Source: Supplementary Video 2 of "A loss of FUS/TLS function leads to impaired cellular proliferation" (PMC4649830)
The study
The authors lower FUS levels by RNA interference in cultured cells, mainly mouse motor neuron-like NSC-34 cells (neuroblastoma × spinal cord hybrid) carrying an inducible shRNA, and ask what this does to the cells.

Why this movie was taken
It follows a single population of NSC-34 cells induced to express shFUS1, an shRNA against FUS. The companion Video 1 shows cells expressing a scrambled control shRNA (shSC). Cells were plated on glass coverslips, and filming began 24 h after induction and continued for about 3 days at 37 °C. Single panel, phase contrast, 10X objective; no fluorescent marker. Images were acquired every 3 min; the file seems to hold about one distinct image per 9 min, each repeated several times. The printed clock starts at 00:00:00 and appears to read about 70 h 10 min at the end. No scale bar is visible in the first and last frames.

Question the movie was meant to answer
What happens to individual cells over time while FUS is being knocked down: do they divide, die or detach, and how does cell number change?

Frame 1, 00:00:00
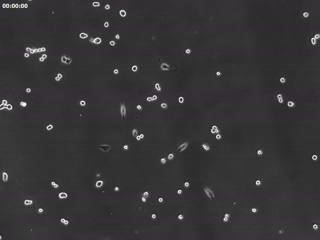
These are NSC-34 cells, a dividing hybrid of neuroblastoma and mouse spinal cord motor neurons. They normally grip the substrate, spread, put out short neurite-like processes and round up briefly to divide. FUS, a mostly nuclear RNA/DNA-binding protein, is known from other work to act in transcription, splicing, RNA transport and DNA repair. Here the induced shFUS1 hairpin directs the RNA interference machinery to destroy FUS mRNA. Existing FUS protein then has to decay or be diluted by division, so any effect should emerge gradually and differ between cells. Phase contrast cannot report FUS level, only shape, adhesion, division and death.

At 24 h after induction the population is sparse, roughly 80 to 90 cells, and most are still round. Their bright rims mark thick, poorly spread bodies, probably because they were plated recently and have not yet built firm adhesions. A minority have flattened into dim spindles, and one cell near the centre extends a thin process, so the coverslip does support attachment. Many cells sit in pairs, with a short chain at upper left; these could be sisters or cells that stuck together at plating. Rounding alone cannot separate weak attachment from mitosis or early death, so each cell's next steps must decide.

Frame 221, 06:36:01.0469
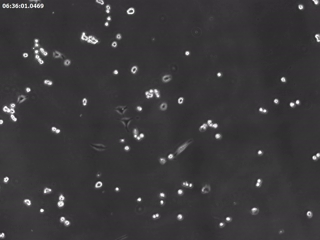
The population is still proliferating, so any loss of FUS has not yet visibly stopped the cell cycle. The clearest case is the upright spindle left of centre: it retracted and was round by about 02:09, had become two cells by 03:21, and both daughters were flattening again by 04:27. They are now separate, thin, angular cells. This is mitotic rounding, in which a cell loosens its adhesions, divides and grips the substrate again. Cells that never flattened divide too, including the isolated cell in the lower left and the one at the right edge. Total number has risen to roughly 100, with no wave of detachment.

Most cells nevertheless remain round and clumped after 6.6 h, which weakens my suggestion that recent plating alone explains their shape. The shSC control cells are mostly round and clumped over their first 20 h as well, so this weak spreading probably belongs to the cell line and substrate rather than to FUS loss. The fuller brightness of many cells may be partly focus, so I do not read it as death.

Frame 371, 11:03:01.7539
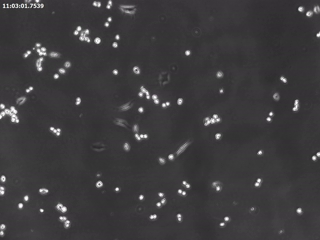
The population keeps dividing about 35 h after induction, so any FUS loss so far has not visibly stopped proliferation. A pair on the left becomes a four-cell clump between 08:54 and 09:36. Such close timing suggests the two were sisters with matched cell cycles. A lone round cell above it divides in the same window. Clumps therefore grow at least partly because daughters stay together, and total number reaches roughly 130. Persistent roundness is clearly compatible with viability and cycling.

Adhesion stays uneven: the large oval cell at the top flattens and elongates, and another above the central clump becomes thin and angular, while most cells remain round.

The first likely death is in the lower right. A round cell swells into a faint, granular disc by 08:09, then leaves only a small remnant. Membrane rupture and lysis probably explain this better than spreading, but one loss cannot be attributed to FUS depletion.

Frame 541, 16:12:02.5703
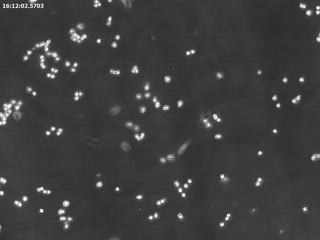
About 40 h after induction, division still outpaces loss, with roughly 170 cells present, close to double the starting number, although clumping makes the count uncertain. The isolated round cell right of the upper centre stretches into a dumbbell at about 13:24 and is a separated pair by 14:30, and a round cell below the upper-left cluster also becomes a pair. The flattened cell above the centre narrows into a spindle, then rounds up between 15:21 and 16:12. This fits mitotic entry, but it has not yet divided.

Adhesion remains mixed. The four-cell clump on the left loosens as its members move apart, so sister cells do not always stay together. Right of centre, part of a round-cell clump flattens into a dim, fanned shape, showing that new substrate attachment is still possible.

One cell probably dies. A large round cell beside the upper-left cluster breaks into several lobes at about 12:26 and within 15 minutes has condensed to a small, bright body that stays fixed in place and yields no daughters. Apoptotic blebbing and shrinkage fit this best, but one such loss does not indicate a population-wide effect of FUS depletion.

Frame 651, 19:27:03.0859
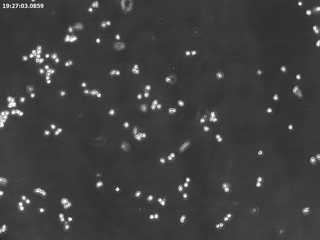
At about 43 h after induction, the cells are still passing through whole cell cycles, so FUS depletion, if under way, has not visibly stopped proliferation. The spindle I read as entering mitosis does divide: it stays round until about 16:40, is a dumbbell from 16:47 and two bodies by 17:22. One daughter flattens at once while the other stays round and bright, and they then overlap. Left of centre, two flattened cells round up within minutes of each other, by about 18:19, and are still undivided at 19:27. They can be followed back to the spindle that split at about 03:00, so they are sisters with matched cycles. Mitotic rounding, rather than lost adhesion, is therefore probable. The oval cell beside the central bright spindle rounds up by 18:21 and is a tight pair by 19:27, and an isolated round cell at the lower right also becomes a pair. Total number is near 170, with no wave of loss.

Attachment still differs between cells. Below the top-left group, one of two round cells spreads into a broad, dim oval from about 17:54. The upper-left chains gather into compact groups, one of which reopens, and a few cells move away. Weak substrate grip probably lets cell–cell contacts and motility reshape these clumps, so clump size is not a measure of proliferation.

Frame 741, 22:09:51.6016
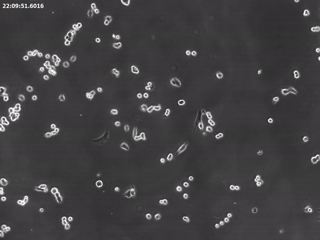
The cells still attach, move and divide at about 46 h after induction, with no wave of loss and the count near 170. After a refocus at about 20:04, previously solid bright bodies resolve as rimmed cells. The concave cell left of centre and the slender cells right of centre were already faintly visible; their tapered shapes show firm adhesion at several points.

The two sisters that rounded up together above the concave cell both divide, at about 19:39 and 19:48. They were born at about 03:00, so one full cycle took some 16.7 h in both, direct evidence that these cells cycled normally through this period. The lower sister's daughters flatten as a joined pair around 20:53 and part by 21:28. The upper sister's daughters stay in contact while one flattens around 21:07. In the lower right, a joined pair gains lobes from about 21:42, probably two more sisters dividing together. Not every new pair is a division, though: two solitary cells in the upper right converge and touch by 20:51.

Adhesion remains reversible. Above centre, the spread body, probably two overlapping daughters, elongates until 21:42, then shortens into an oval, probably by releasing contacts and contracting its actin cortex. This turnover need not reflect FUS loss.

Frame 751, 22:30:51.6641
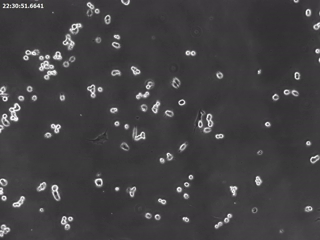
The cells are remodelling their attachments within minutes, and over this interval more of them let go than spread. The spindle below the central group shortens into a small oval by 22:24 and only partly re-extends. The spread partner of a joined pair at the right rounds up as the two separate, and flattened cells at the lower left and lower centre also draw in. Retraction this fast probably reflects actomyosin contraction pulling weak contacts loose, rather than a direct step in FUS loss. The opposite also occurs: the concave cell becomes jagged and broader, so its margin is still active.

A dead cell completes its breakdown. The small body near the upper-left chain, left by the cell that fragmented at about 12:26 and fixed in place since, abruptly loses its bright rim between 22:18 and 22:24 and becomes a dim disc. This is probably late membrane rupture of an apoptotic cell rather than spreading.

A lone oval cell at the lower centre elongates by 22:24 and is two-lobed by 22:30, possibly dividing. The pair to its upper right turns irregular, then multilobed; paired sister divisions or blebbing could explain this. Clumps keep rearranging, with no mass detachment.

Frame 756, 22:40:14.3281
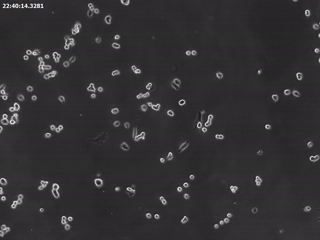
Several cells regain grip on the substrate over these nine minutes, reversing the earlier lean towards retraction. The spindle below the central group re-extends and thins. The two daughters above the concave cell, round at 22:30, both become wider and dimmer, as do two round cells to their left. Nearby cells keep bright rims, so this is individual flattening rather than a focus shift. Probably actin-driven protrusion and new integrin contacts are overcoming cortical tension. The matched timing in the daughters may reflect a shared cell-cycle stage.

Release continues elsewhere: the oval cell beneath the spread pair right of centre becomes a small round body, and the upper-left clumps rearrange again.

A two-lobed body near the top is now a single round cell, so two lobes alone do not prove division; my lower-centre call at 22:30 should stay tentative. No death or mass detachment is clear, and this reversible attachment cannot yet be tied to FUS loss.

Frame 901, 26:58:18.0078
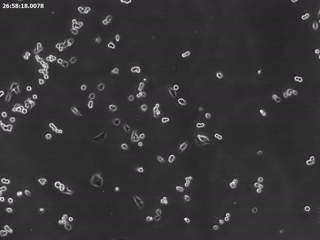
About 51 h after induction, the cells still divide, and more of them now hold a spread shape, so neither proliferation nor attachment has visibly failed. Near the top left, the lower of two round cells that have just parted becomes two smaller bodies between 23:51 and 24:07, probably a division. Two dim ovals at the left edge lengthen into tapered cells by 25:31 and stay spread. In the lower left, a large cell remains round until about 24:49, then flattens into a broad, textured cell with an irregular margin. Active spreading fits this better than the smooth fading of the earlier suspected lysis, though only persistence would prove it.

Rounding does not always lead to mitosis: the small cell above the concave one spreads, rounds up by 25:31, then re-extends as a single spindle. Likewise, a lone cell at the lower right becomes two-lobed, then round again, probably by reversible cortical contraction. The count is now about 190, only slightly above that at 20 h, so growth is slowing; I see no new death and no mass detachment.

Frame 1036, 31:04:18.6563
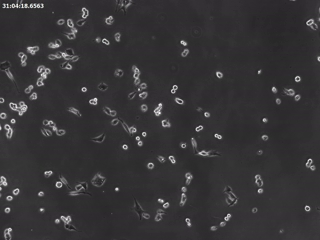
About 55 h after induction, the population shifts further toward firm attachment, and the spread shapes are now lasting for hours. The broad, textured cell in the lower left keeps an active, angular margin throughout, which supports spreading rather than lysis. Beside it, a compact group fans out into elongated cells. A clump in the lower right opens from about 28:19 and stays flattened, and the spindle at the lower centre becomes a multi-pointed cell. One left-edge cell trails a long, thin process, and a cell at the top margin puts out several. Stable adhesions and cytoskeletal extension probably underlie this. The shSC cells are also beginning to flatten at this age, so longer culture is at least part of the cause.

Division is harder to find. Left of centre, a small clump shifts between two and three lobes without clearly adding a cell. At the right, a body that was already two-lobed at 26:58 stretches, then separates into two round cells by 31:04, which is parting of a pair rather than proof of division. Many cells remain round, and I see no clear lysis or mass detachment.

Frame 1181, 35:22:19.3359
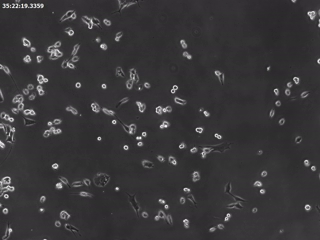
About 59 h after induction, one cell dies visibly while attachment is both gained and lost elsewhere. In the lower left, a round, smooth-rimmed cell breaks abruptly into a cluster of bright blebs between 33:49 and 33:56, stays lobed for over an hour, and has condensed to a smaller, bright body by 35:22. Too many lobes appear at once for a normal division, so apoptotic blebbing is the likely process.

The concave cell left of centre, spread for many hours, withdraws its points after 33:13 and is a small, round, undivided cell from 34:40. Above it, a dim, flattened cell rounds up by 33:55 and also stays single through 35:22. Lost adhesion or early stress is possible, but neither cell shows blebbing or lysis.

Other cells extend further. The tapered group right of the lower centre yields a broad, multi-pointed cell, and a left-edge clump sends out long, thin processes. Right of the upper centre, an oval cell rounds up by 32:31 and is a dumbbell by 33:21; one partner then tapers, consistent with division and respreading.

The large textured cell in the lower left loses its angular margin by 35:22 and looks rounded and granular, so its viability is again uncertain. The count is about 200, with no mass detachment.

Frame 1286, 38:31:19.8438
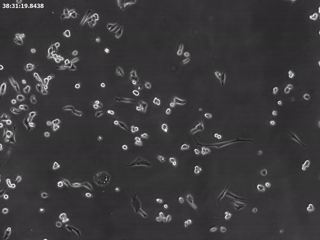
About 62 h after induction, the population again favours spreading over release, and some cells now stretch far. The multi-pointed cell right of the lower centre steadily lengthens into a thin, fork-ended strap, probably as forward adhesions hold while its cytoskeleton extends against them. The oval cell left of it flattens into a broad triangle by 38:01, a round cell at the right becomes a spindle, and a rounded body right of centre turns angular. The thin cell above centre overextends by 37:25 and then partly shortens, so such reach remains reversible.

Several lone round cells left of centre neither spread nor divide. One loses its bright rim in the last half hour, possibly dying. The large textured cell stays round, granular and immobile, which now argues against my active-spreading reading; degeneration is possible, but it has not lysed.

I see no unambiguous division: a two-lobed body near the left clumps parts into two tapered cells that rejoin, and may already have been a pair. Cell number looks roughly unchanged.

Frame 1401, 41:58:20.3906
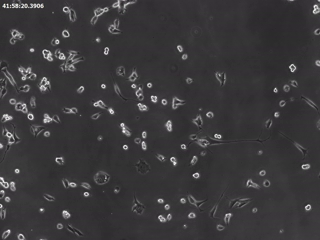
About 66 h after induction, the cells still spread and move, but I find no convincing division and total number looks roughly unchanged. The lone body above and left of centre that looks like a new pair by 39:07 already had two lobes hours earlier, so its partners have turned side by side rather than divided. Another round cell below it flattens until about 40:46, then contracts without dividing. My description of the lone round cells there as inert was too broad.

The cell that blebbed in the lower left is lost. Its compact bright body drifts against a neighbouring spindle, loses its sharp outline at about 38:58 and is gone by 39:05, so it has detached or fallen apart.

Motility looks vigorous. The thin cell above centre retracts into a compact tripod by 40:19, then re-extends along a new axis, probably releasing old adhesions and repolarising. The long strap becomes a fine, neurite-like process that advances rightward with a forked tip. The thick body at its base may partly be neighbours that flattened beside it. At the right, an oval cell stretches into a spindle.

The broad triangular cell at the lower centre instead shrinks into a dim, jagged disc, suggesting lost adhesion or early degeneration. The large granular cell has still not lysed. The neurite-like outgrowth could reflect differentiation, but long processes also form in the shSC control.

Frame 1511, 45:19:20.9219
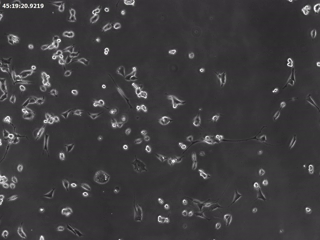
About 69 h after induction, the cells move and spread actively, with no mass detachment and total number roughly unchanged. The neurite-like process stops advancing but keeps its forked tip. A neighbouring oval cell moves down to that tip by 44:07, then flattens into a triangle against it. The process probably serves as an adhesive surface, though shared adhesion is not evidence of a synapse.

On the left, clumps open into elongated cells, and a round cell beside a flattened one stretches into a narrow spindle. At the right, another spreads towards a small clump. The right-hand spindle instead contracts by 42:28, then re-extends elsewhere.

Two bodies separate into pairs left of centre, but both may have begun as joined cells, so division is unproven. Nearby, a bright round cell turns hazy and speckled from 43:40, possibly dying by blebbing. The jagged disc keeps reshaping its margin, so I called degeneration too readily; the large granular cell remains unchanged.

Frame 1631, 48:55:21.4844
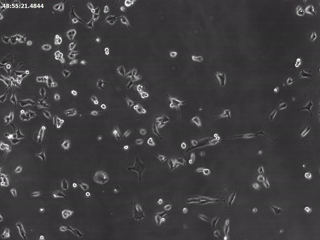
About 73 h after induction, the cells favour spreading and outgrowth, with no mass detachment and number roughly unchanged. The jagged disc lengthens by 46:31 and becomes a four-pointed star by 48:13, so it is a viable, re-anchored cell and my degeneration reading was wrong. Left of centre, a small cell that had stayed round turns abruptly into a dim, spiky body between 47:43 and 48:13. Protrusion after a long round phase fits best, though early blebbing remains possible.

The triangular cell at the fork tip elongates and shifts back along the process, strengthening the idea that the process serves as an adhesive track. Top-left cells put out long processes, while lower-centre cells align into a bundle, probably through shared adhesion. At the right, a spindle contracts by 46:31 and re-extends by 47:43.

Two solitary cells right of the upper centre converge and join, which is not division. I see no unambiguous division or lysis, and the large granular cell is unchanged.

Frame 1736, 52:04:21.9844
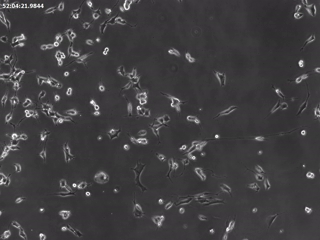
About 76 h after induction, the cells keep releasing and regaining grip, with no mass detachment and number roughly unchanged. The spiky cell left of centre holds its protrusions until about 49:55, narrows, and is a smooth round cell from 51:34. This reversibility supports protrusion over blebbing. A round cell to its lower left flattens by 49:25 and stays elongated, while the star-shaped cell re-anchors as a long, concave one.

The neurite-like process thins to a thread and reaches further right, losing its fork, while the cells at its base draw together. A spindle-shaped body sits within it and shifts rightward, so I was probably wrong to treat it as one cell's outgrowth: at least two cells may be linked, the leading one pulling the thread taut. Near its tip, a long-lived spindle retracts between 50:22 and 50:58 and stays round, undivided.

Left of centre, a bright cell is two-lobed by 50:22 and remains so, possibly a division. The large granular cell has not lysed.

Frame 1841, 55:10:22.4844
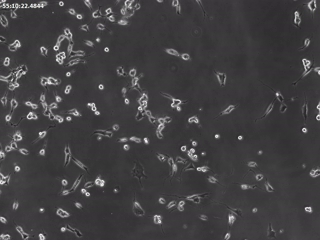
About 79 h after induction, the cells still remodel their attachments, but one large cell probably dies. The large granular cell at the lower left, rounded and immobile for many hours, is intact at 53:01 and within about half an hour collapses to a bright, lobed mass with roughly 40% less projected area. It stays a compact, lobed cluster to 55:10. Apoptotic blebbing and shrinkage is the best reading, as in the neighbour that blebbed near 33:56. An abnormal division into several daughters is less likely because no lobe respreads. Blebbing alone can still be reversible in neuronal lines (PMC10329692), and one cell cannot be tied to FUS loss.

A cell also detaches. Above and left of centre, one member of a long-standing joined pair lifts out of focus at about 54:40 and is gone by 54:50, leaving its partner as a single round cell.

The thread to the right has largely disappeared by 52:31. Its leading spindle contracts into a lone round cell, while the cells at its base also round up. Releasing anchorage probably removed the tension, supporting my multicellular reading.

Elsewhere grip is regained: left of centre, a forked spindle opens into two elongated cells still touching, probably already paired, while the concave cell shortens into a dim, spiky disc. There is no mass detachment.

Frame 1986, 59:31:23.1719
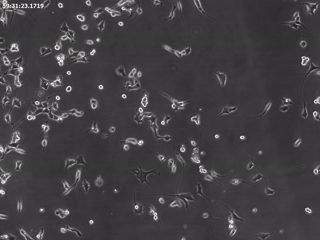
At about 83 h after induction, the cells spread and link up further, while isolated cells complete their death. The lobed cluster from the large granular cell draws into one bright-rimmed round body by 56:37, then abruptly loses that rim by 57:19 and remains a small, dim, granular disc that no longer changes through 59:31. This sequence of blebbing, compaction and sudden loss of contrast matches the earlier fragmented cell near the upper-left chain, so apoptosis ending in membrane rupture is much more likely than a failed division. Above it, a long-standing two-lobed body left of centre becomes a single oval by 58:04, which weakens my earlier division reading.

A small round cell near that oval turns irregular at 57:19, shrinks by 58:04 and is gone by 58:46, probably by death and detachment.

The spiky disc again proves viable, extending into a broad, branched star. Left-hand clumps open into a flattened network, and lower-centre cells send out long, fine processes, probably as adhesions stabilise. There is no mass detachment, but the shSC cells are visibly more numerous by now, so the lack of growth here is unlikely to be an effect of culture alone.

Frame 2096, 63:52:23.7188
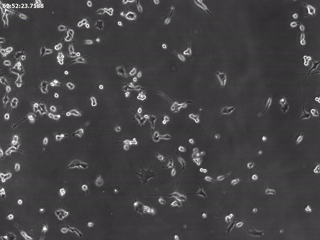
About 87 h after induction (the partly hidden clock reads 62:52 in sequence), the cells release their grip more than they spread, so the firmer attachment I credited to stabilising adhesions was temporary for many of them. The flattened network on the left breaks up into separate oval and round cells. In the lower left, two elongated cells beneath a spread pair shorten from 60:07 and are small round bodies by 62:16. They then meet as one bright, two-lobed body, which is contact and not division. The spindle beside the dead cell's granular remnant rounds up by about 61:40 and stays single, and two spindles near the left edge round up later. This staggered timing and lack of daughters favour weakened adhesion with cortical contraction over mitosis; early stress is possible.

The spread pair remains attached, reshaping into a low arch, and the large branched star keeps its grip with shorter points. I see no clear division, lysis or mass detachment. The shSC cells stay spread in dense sheets into the last hours, so this release is not simply what the line does with age, although their closer packing may also help them hold on.

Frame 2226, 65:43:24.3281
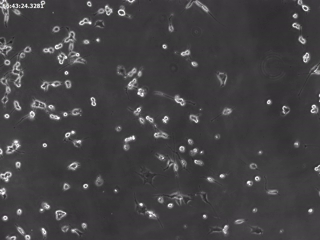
At about 91 h after induction (the partly hidden clock fits 66:43 in sequence) the cells keep losing grip, extending the previous release. The spread pair in the lower left, which I had noted as still anchored, dims to an oval by about 64:10, reopens into a jagged shape until about 65:00, then draws into a compact, bright-rimmed body by 66:07. This stepwise collapse suggests failed re-adhesion under cortical tension. At the right a spindle shortens to a single round cell by about 65:30, and other spindles there round up without daughters, so mitosis is unlikely.

Below the collapsing pair, the two-lobed body stretches, and by 64:46 its cells have parted with a thin thread between them that is later lost. This supports contact rather than division.

Release is not universal: the branched star and the lower-centre bundle stay spread. The granular remnant is unchanged. I see no clear division, lysis or mass detachment, and number looks roughly steady. Weakened adhesion or stress is plausible, and the shSC cells remain spread at this age, but one film of each cannot assign the release to FUS loss.

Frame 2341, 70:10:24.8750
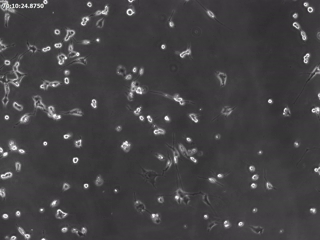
At about 94 h after induction, the cells mix renewed spreading with continued rounding, and one probably dies. On the left, a round cell below the flattened pair breaks into several small lobes by 67:19, stays irregular with hazy material beside it at 68:22, then is one round body that dims and blurs from about 69:27. Apoptotic blebbing followed by loss of membrane integrity fits best, since no daughters appear and other cells here took the same course.

Nearby, a compact clump opens into an angular cell linked to its neighbours, and left-edge cells flatten into a pointed network. Below, a spread cell withdraws its long process and an oval cell rounds up undivided. The branched star and the granular remnant persist.

Over the movie, number roughly doubled from about 85 to 170 in the first 16–20 h, crept to about 190–200 by 27–35 h, and has stayed there since, with scattered losses but no mass detachment. The shSC control begins at a similar density and covers a similar area until about 35 h, then keeps expanding to about three times the area covered here. FUS-depleted cells have therefore probably stopped or greatly slowed proliferating, with scattered death contributing.

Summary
NSC-34 cells grip the substrate, spread, move and round up to divide. The induced shFUS1 targets FUS mRNA, so FUS should fall gradually as existing protein decays or is diluted. Phase contrast cannot show this. From 00:00 to about 20:00 (24–44 h after induction), the cells divided readily and doubled from about 85 to about 170, although most stayed round. One spindle split at about 03:00, its daughters respread, and both divided again at 19:39 and 19:48, a cycle of some 16.7 h. Number then crept to about 190–200 by 27–35 h and stayed there to 70:10, as convincing divisions became rare (the last at about 33:21) and scattered cells were lost.

Attachment changed more visibly. From about 25:00 more cells flattened, and by 52:04 many had long processes or joined networks. Between about 60:00 and 67:00 many released again, usually rounding without producing daughters, and some respread by 70:10. Several isolated cells died by blebbing and condensing, but no wave of death or detachment occurred.

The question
The movie answers this largely for cell number. Cells divide clearly at 03:00, 13:24, 16:47, 19:39 and 33:21. Isolated cells die or detach: lysis at 08:09, blebbing at 12:26, 33:56, 53:24 and 67:17, detachment at 54:40 and loss at 58:46. Mass detachment is absent. About one doubling is followed by some 40 h with almost no net growth despite ample free space. In the companion shSC movie, cells start at a similar density, are just as round, and cover the same fraction of the field as here at 35 h (about 14%). They then expand into dense sheets covering about 38% at the end, against 13% here. FUS knockdown is thus associated with a late block or marked slowing of proliferation, with scattered death contributing. Counts are accurate only to about 15%, covered area mixes number with spreading, deaths were not counted in shSC, and one film of each without a FUS measurement does not prove the cause.

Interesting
The population stalls after about one to one and a half divisions in the film. Gradual dilution of existing FUS by division is one possible explanation for the delay; p53 or DNA-damage arrest, or slow RNAi onset, are others. Confidence in the stall is high, in its cause low. A tagged FUS reporter with FUCCI cell-cycle sensors, and RNAi-resistant FUS rescue, would separate them.

Dying cells share a sequence: abrupt lobing within minutes, a compact bright body for about 2 to 10 h, then sudden loss of phase contrast or detachment. The lower-left cell that spreads from 25:00, collapses at 53:24 and dims at 57:19 fits it, so I am fairly confident that it died rather than failed to divide. A similarly large, granular cell appears in shSC, so its form is not specific to FUS loss. Caspase and membrane-integrity dyes would confirm the sequence.

A long thread (about 38:00–52:00) carries a moving spindle, and its cells round up after it disappears. I am moderately confident that several cells were linked under tension, so apparent neurite outgrowth may partly be intercellular bridging. Sparse membrane labelling, laser severing and βIII-tubulin staining would test this.

Early roundness is shared with shSC, but the late release is not: control cells stay spread to the end. Their higher density may stabilise attachment, so tracking paxillin and F-actin at matched density, with and without FUS rescue, would be needed.

